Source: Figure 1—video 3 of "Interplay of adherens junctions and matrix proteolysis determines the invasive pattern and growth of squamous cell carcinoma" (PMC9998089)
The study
The authors combine computer modelling, 3D culture, patient tissue and mouse tumours to ask what sets the way squamous cell carcinoma cells invade surrounding matrix, testing matrix proteolysis and cell-cell and cell-matrix adhesion.

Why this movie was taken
It is one of four example movies in the opening descriptive part, on the dynamics of invasion in human tumour tissue. Pieces of patient squamous cell carcinoma (head and neck/oral), about 1 mm³, were embedded in a collagen I/Matrigel gel and filmed by time-lapse microscopy. No genetic change or drug is described for these explants. The image is a single greyscale panel, apparently phase contrast as in the matching figure, with no fluorescent marker. Methods give one image every 10 min; the file repeats frames (about 111 distinct of 329), and no clock or scale bar is visible. That this file shows such an explant is inferred from the figure and text.

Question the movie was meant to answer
How do the carcinoma cells move relative to the surrounding matrix over time, singly or in groups, and with what shape?

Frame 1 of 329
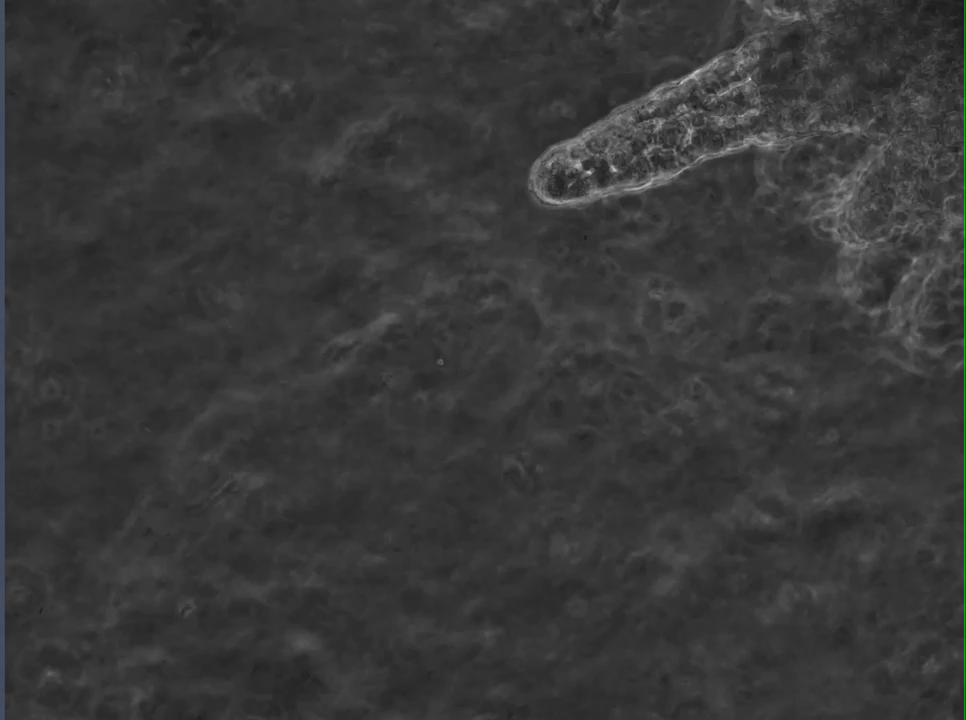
The carcinoma in this explant is already invading as a cohesive group: a tapering strand many cells wide extends from the dense tumour mass into the surrounding collagen I/Matrigel, and its cells are packed edge to edge like cobbles behind a blunt, rounded tip. Squamous carcinoma cells come from a stratified epithelium and often keep their cadherin junctions and desmosomes, so they can advance as a connected tissue. In other work, such strands move when cells grip matrix through integrins, pull with actomyosin, and open space by proteolysis or by pushing fibres aside, sometimes with fibroblasts leading; division can add bulk from behind. The experiment asks whether this tissue advances singly or in groups, and in what shape.

The strand's smooth, continuous margin suggests strong cohesion and perhaps tension along its outer cells, although phase contrast brightens any such edge and shows no junctions or myosin directly. Granular, refractile material just behind the tip could be keratinised or dying cells, or debris. Lower on the explant, shorter rounded lobes bulge from the margin. I see no clearly detached carcinoma cells ahead of the tip; the faint shapes in the gel are out of focus and cannot be identified. One frame cannot show whether the strand is advancing.

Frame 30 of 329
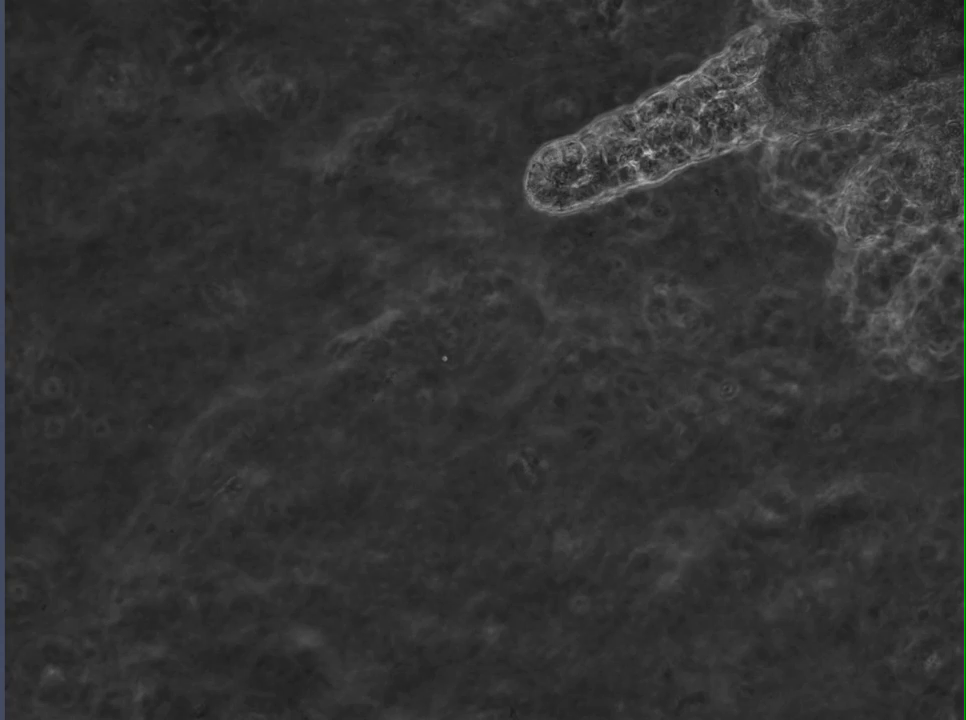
The carcinoma pushes outward as connected tissue, and the strand lengthens and broadens together. Over roughly an hour and a half the tip gains about half a cell width relative to the gel, while its end grows wider and the outer margin stays unbroken. Cells all along the strand move tipward at about the tip's pace, so the whole column is advancing, not just its front; the changing cobbled pattern suggests they also exchange neighbours as they go. Traction at the front, pushing from behind, or both could drive this. The gel shifts toward the explant, slightly more near it than far away, as pulling cells would cause; stage drift may add to the overall shift, but not to that difference. Tumour spheroids in collagen likewise draw matrix inward (PMC7192581).

The refractile cluster behind the tip has dispersed or left focus, so it was not a fixed plug of keratin. The lower lobes spread farther into the gel as a broad, rounded front, so the margin advances in more than one shape. No carcinoma cell visibly detaches. Two small bodies in the gel move independently, changing shape; the one far from the explant crosses about eight cell widths and leaves view. They are probably motile cells, possibly leukocytes carried over with the tissue.

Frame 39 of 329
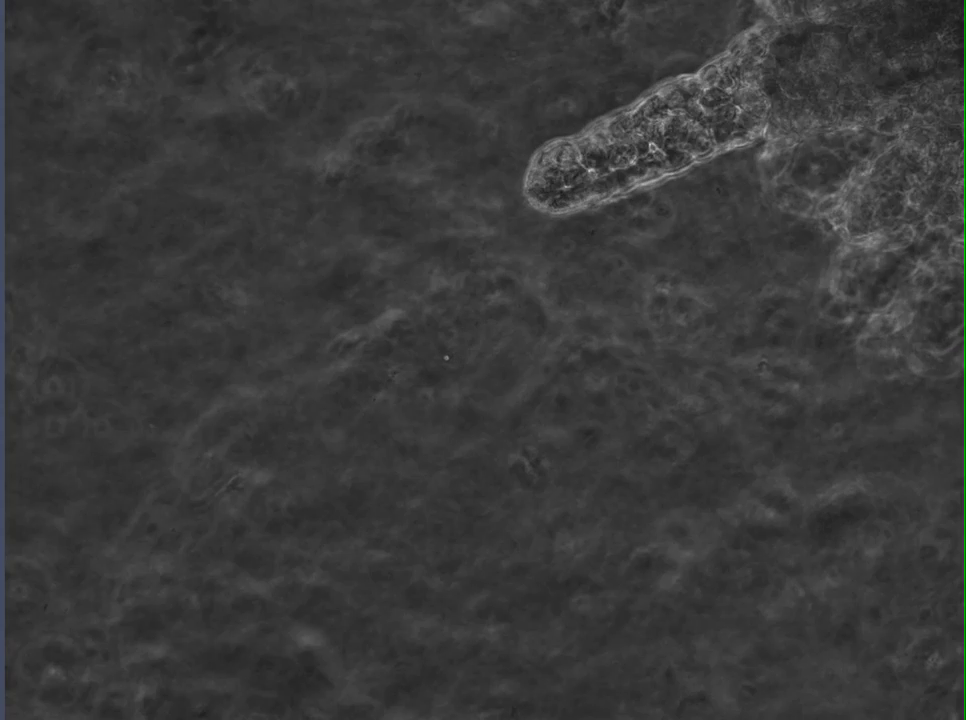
The carcinoma strand slows while its cells keep moving inside it. Over roughly half an hour the tip gains only about a tenth of a cell width relative to the gel, less than its earlier pace, yet the cells behind it still shift tipward and their cobbled pattern changes from image to image. They are probably packing closer behind the front and sliding past one another inside a stable outer layer; small focus changes could add to the flicker. The upper flank near the base becomes more lobed, with a bulge and notch, suggesting that cells press outward there without breaking the margin. A front that lags its own cells fits matrix that yields slowly, but the interval is short. The lower lobes hold their extent too.

One small body in the gel below the lobes travels toward the explant, changes shape, then nearly stops, while the nearby speck barely moves. It may be a lone motile cell, possibly a leukocyte carried over with the tissue. Nothing shows it left the carcinoma.

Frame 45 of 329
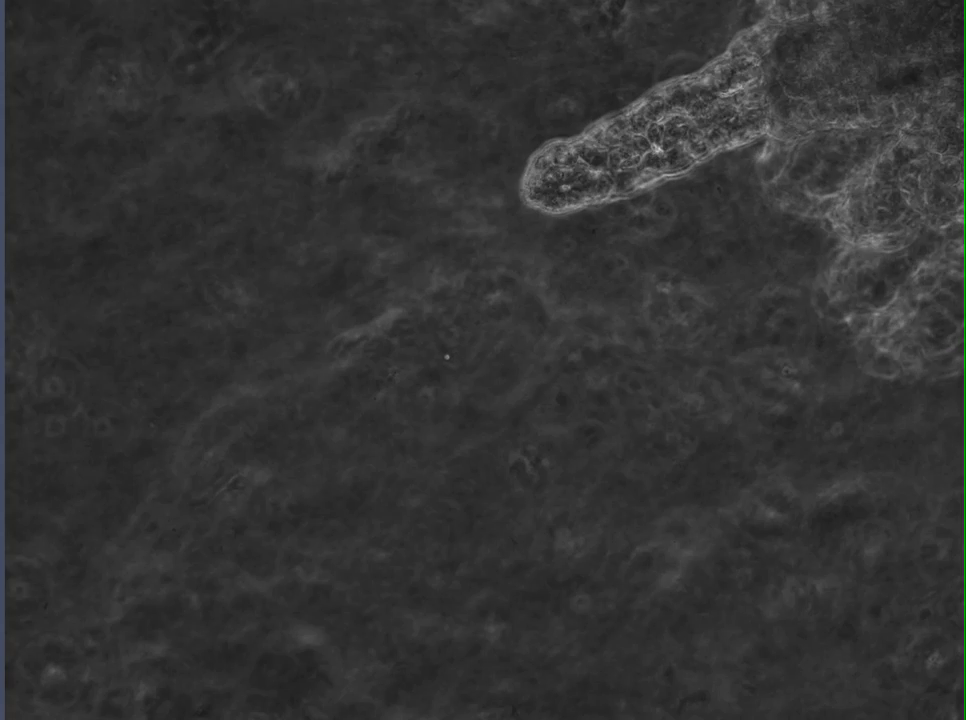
The carcinoma strand advances again as one tissue. Over about 20 minutes the tip gains roughly a fifth of a cell width relative to the gel, a quicker pace than in the last half hour, while cells just behind it also move tipward. The cobbled interior again changes from image to image, so cells probably keep shifting within a continuous outer layer as the front moves. The upper flank is now smoother, so the bulge and notch were short-lived. Contractile tension along the outer cells could flatten such bumps, or cells behind could fill them in, but a focus shift may contribute. The lower lobes hold their overall extent while the cell outlines within them rearrange, and no carcinoma cell separates.

The small body in the gel barely moves in the first half of the interval, then steps farther toward the region beneath the lobes while nearby gel features stay put. This stop-and-go travel, with changing shape, favours a lone motile cell over passive drift, though its identity remains unknown.

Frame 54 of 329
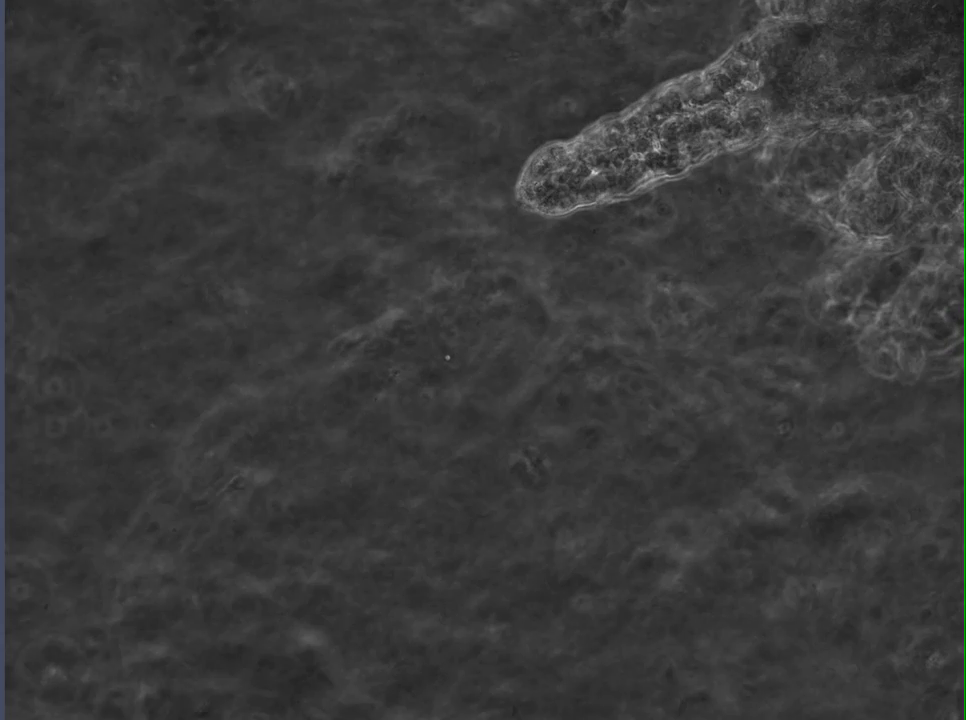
The carcinoma strand keeps advancing as a single body while its interior reorganises. Over about half an hour the tip gains roughly a quarter of a cell width relative to the gel, holding the pace of the last interval, and cells along the strand move tipward with it. The outer margin stays unbroken. Toward the base, a lengthwise seam sharpens and persists among the cobbled cells, as if they were separating into two files. It may be a boundary between groups of cells shifting past each other, or a fold or deeper layer coming into focus. The lower lobes keep their reach while the cell outlines within them change, and no carcinoma cell detaches.

The small body in the gel turns and moves away from the lobes, covering far more ground than the strand tip while the gel nearby stays put. This strengthens the case for a lone motile cell and weakens any idea that it is steadily drawn to the tumour. Its identity remains unknown.

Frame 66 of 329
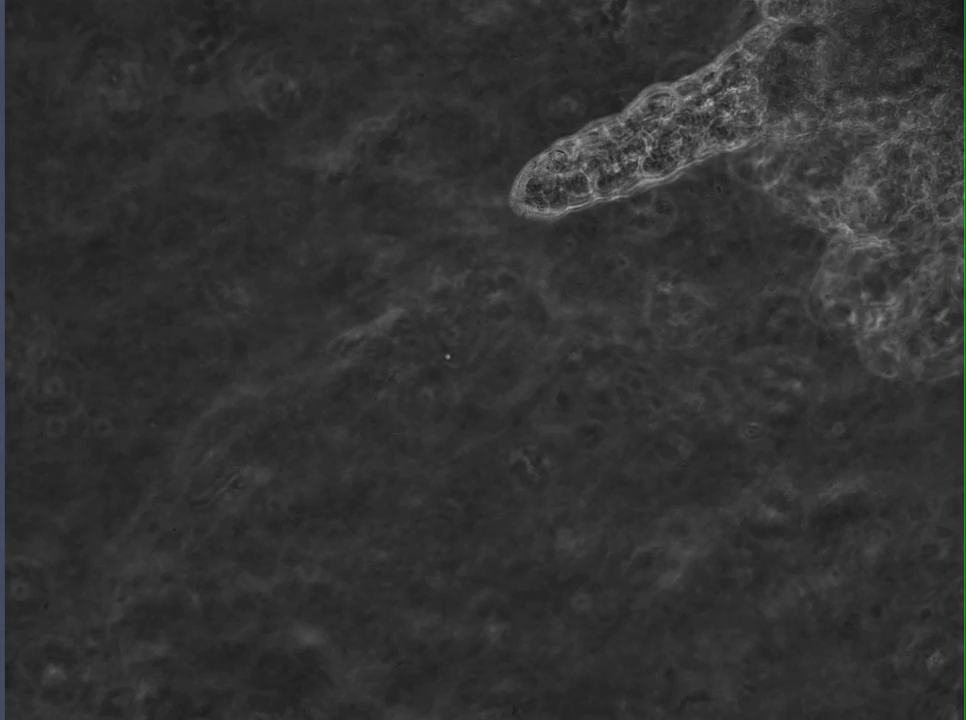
The carcinoma strand reshapes its front and advances at its quickest sustained pace so far. Over about 40 minutes the tip gains nearly half a cell width relative to the gel, while its rounded, knob-like end tapers into a smoother wedge. Cells all along the strand move tipward at a similar pace. The tip's cells have probably repacked lengthwise, with the outer layer drawing the shoulder in, so the earlier widening was reversible and is unlikely to reflect growth alone. On the upper flank, a large rounded profile now bulges outward while staying inside the margin. It could be a cell rounding for division, a swollen cell or a small cell cluster; no split is visible.

The lengthwise seam has broken up, so it was not a lasting boundary between two files. The lower lobes keep their reach while their internal outlines change, and no carcinoma cell detaches. The small body in the gel lingers, then moves farther from the lobes late in the interval, while a neighbouring feature stays put, as a lone motile cell would.

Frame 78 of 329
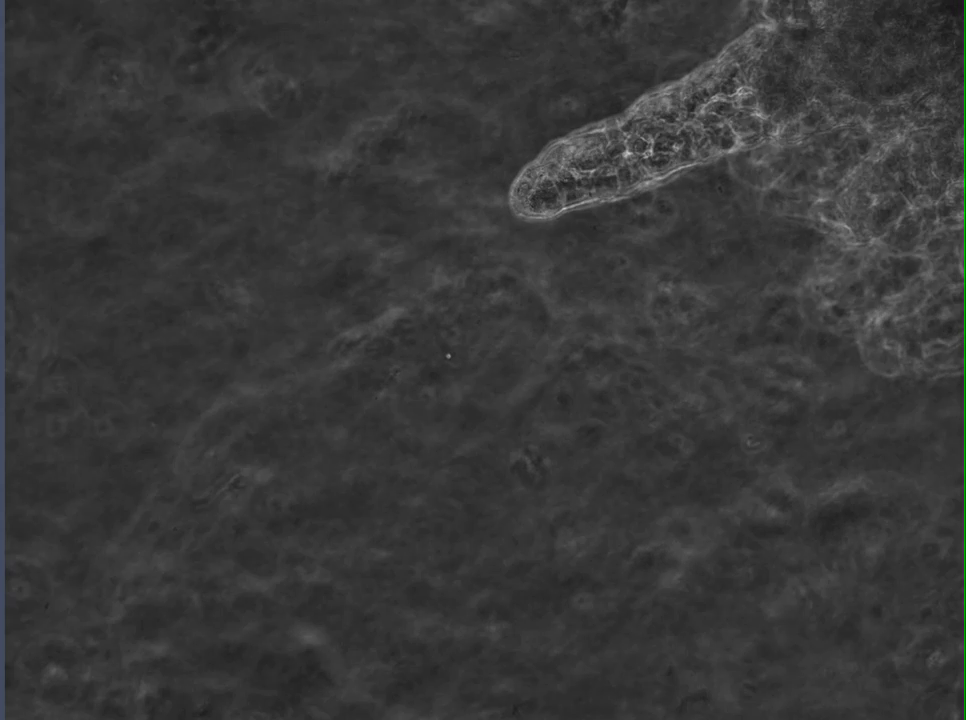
The carcinoma strand holds its ground while its cells keep repacking. Over about 40 minutes the tip gains no more than a hair's breadth relative to the gel speck, and its wedge-shaped end becomes slightly blunter again. This supports a front that changes shape reversibly while still anchored to the tissue behind it, probably through a balance of crowding from within, tension along the outer cells and resistance from the matrix.

The large rounded profile on the upper flank is gone and the margin there is flatter. I see no pair of daughter cells in its place, so division remains unproven; the cell or cluster may have flattened, moved inward or left focus. Near the strand's base, rounded cell outlines become clearer, then shift again without any gap opening. The lower lobes keep their reach, but their upper lobe's smooth contour gives way to a more cobbled pattern, through cell rearrangement or a change of focus.

No carcinoma cell detaches. The presumed lone cell steps slightly farther from the lobes, then pauses while still changing shape.

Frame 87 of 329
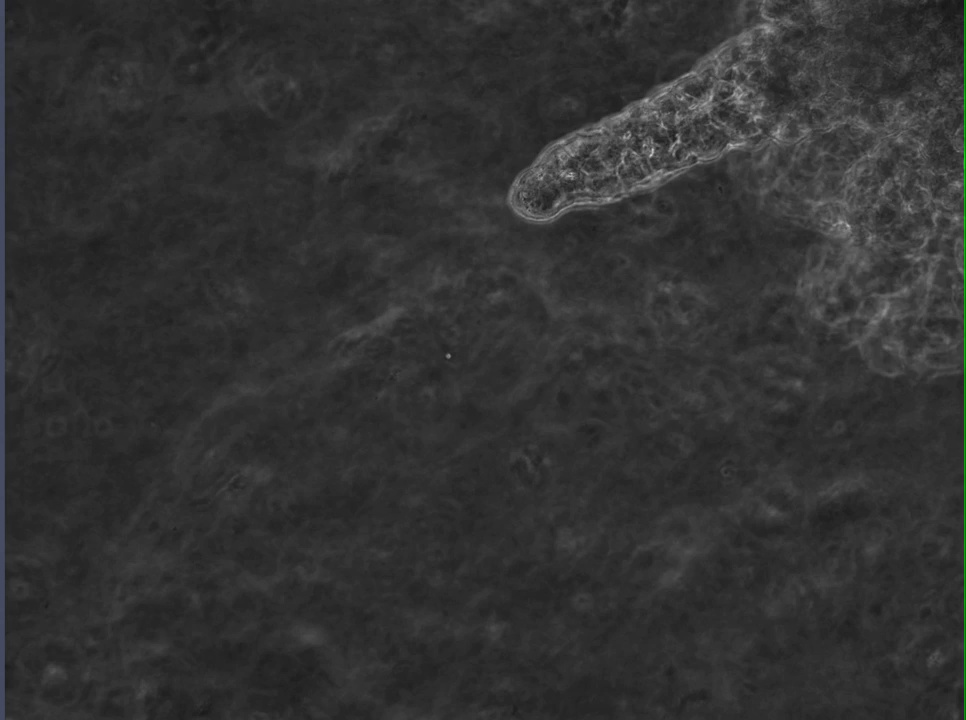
The carcinoma strand again reshapes without really advancing. Over about half an hour the tip gains at most a sliver of ground relative to the gel speck, while its end becomes more knob-like, with a shallow waist just behind it on the lower flank. The knob had earlier smoothed into a wedge, so its return supports a front that cycles between shapes, probably as cells crowd forward and the outer layer pulls in unevenly. The lower margin turns gently scalloped, perhaps because individual cells push against it, but it stays unbroken. Inside, the cell outlines are rearranged again, with some contribution from focus likely.

The lower lobes keep their reach. A round, dark profile appears briefly at their edge and is no longer distinct by the end; it could be a rounded cell or a swelling, and nothing shows a carcinoma cell leaving.

The presumed lone cell ends its pause with a late step farther from the lobes, while nearby gel stays put. Its stop-and-go travel contrasts with the strand's slow collective creep.

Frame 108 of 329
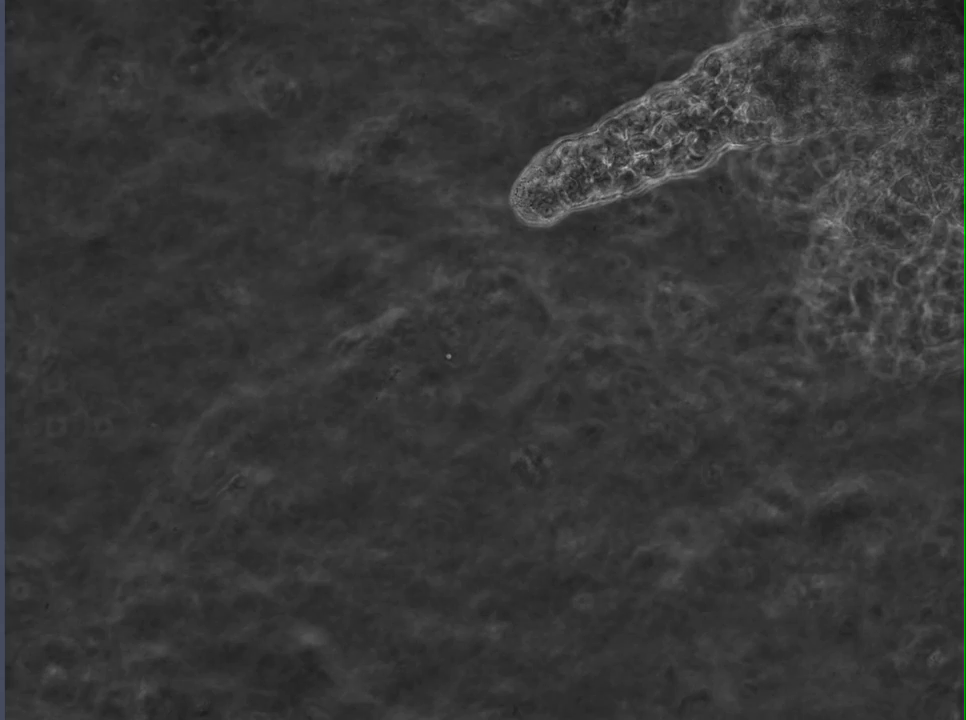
The carcinoma strand keeps repacking but makes no headway over about 70 minutes. Relative to the gel speck, the tip ends level with or a hair behind where it began and tilts slightly toward its lower side, while the knob and its waist smooth into a blunter, more even end. This is a further turn of the shape cycle, and it suggests that inward tension and matrix resistance can offset crowding from behind. A rounded profile sits just inside the upper flank near the base, possibly a cell rounding up, but no division is visible.

The larger change is in the lower lobes. Their cleft becomes less distinct and their cells show as a mesh of rounded and elongated outlines, while the outer reach barely changes. The lobes may be knitting into one broad front, although a focus shift could sharpen the outlines and hide the cleft.

No carcinoma cell detaches. The presumed lone cell grows faint, probably slightly out of focus, but stays traceable: it loops toward the lobes and back, ending close to where it began.

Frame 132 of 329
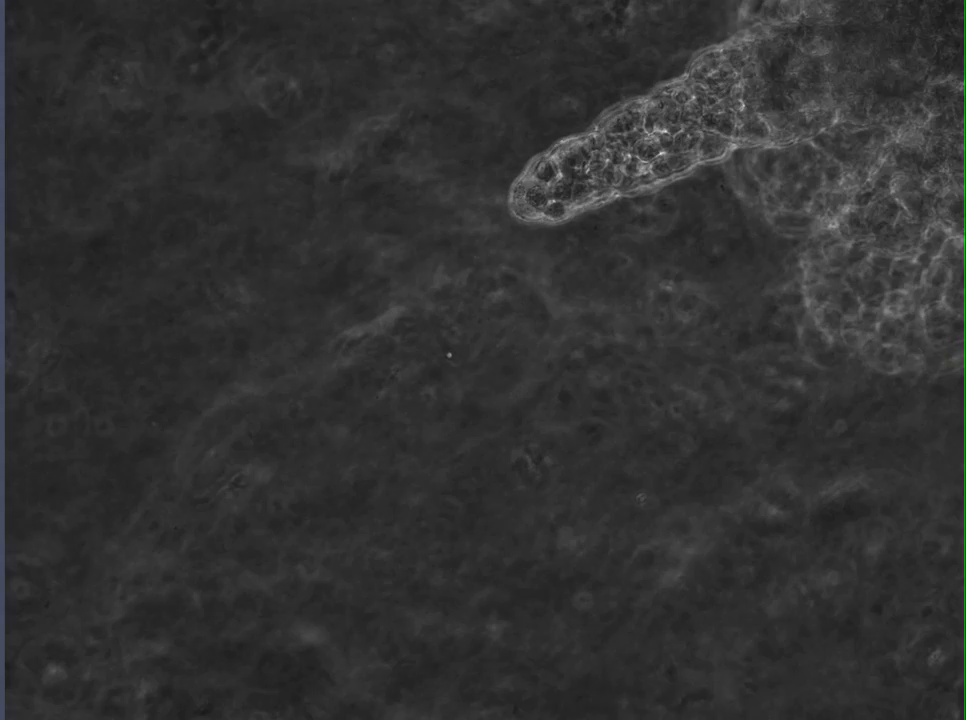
The carcinoma strand repacks its tip without extending it. Over about 80 minutes the front gains no more than a sliver of ground relative to the gel speck, while two or three large, rounded dark profiles emerge in the formerly granular tip. They could be cells rounding or swelling, vacuoles, or deeper cells coming into focus; no division is visible. The upper flank becomes more scalloped, but the margin stays continuous, so the tip's cells are changing shape or place inside an intact outer layer.

The lower lobes regain distinct, rounded contours with a clear cleft between them, while their reach barely changes. This weakens my earlier suggestion that they were knitting into one front; that blurring was probably focus or a reversible rearrangement. Each lobe seems to hold together as its own cohesive group.

No carcinoma cell detaches. The presumed lone cell crosses the gel below the lobes, sharpens into focus, lingers with changing shape, then moves away late in the interval, ending about four cell widths from where it began.

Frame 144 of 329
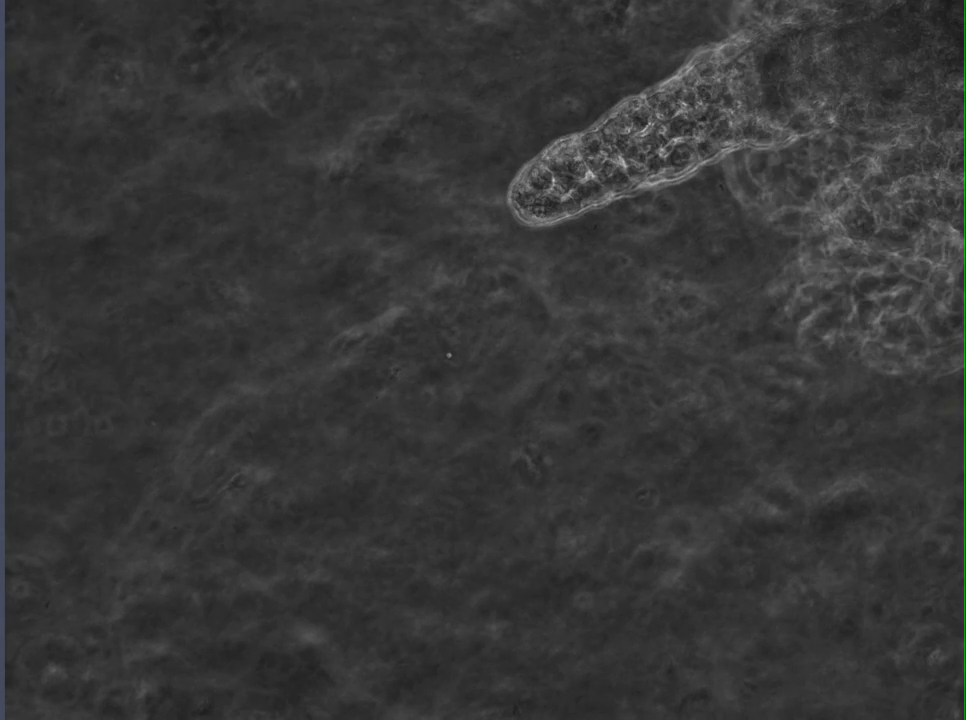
The carcinoma strand keeps turning over its cell arrangement at the tip without advancing. Over about 40 minutes the front gains at most a sliver of ground relative to the gel speck. The large rounded profiles at the tip mostly give way to a finer, granular texture, with no paired daughter cells in their place. That makes transient rounding, swelling or a focus change likelier than division, though none is proven. The upper flank loses some of its scalloping, so those bumps too were short-lived, and the outer margin stays unbroken.

The lower lobes change more. Late in the interval, the rounded mesh in the lowest lobe becomes wavy, elongated outlines, while its reach stays almost the same. Its cells may be stretching or sliding past one another, but the rim softens as well, so a different focal layer could explain much of this.

No carcinoma cell detaches. The small body in the gel below makes a short excursion toward the explant and returns almost to its starting point, changing shape, as an exploring motile cell would.

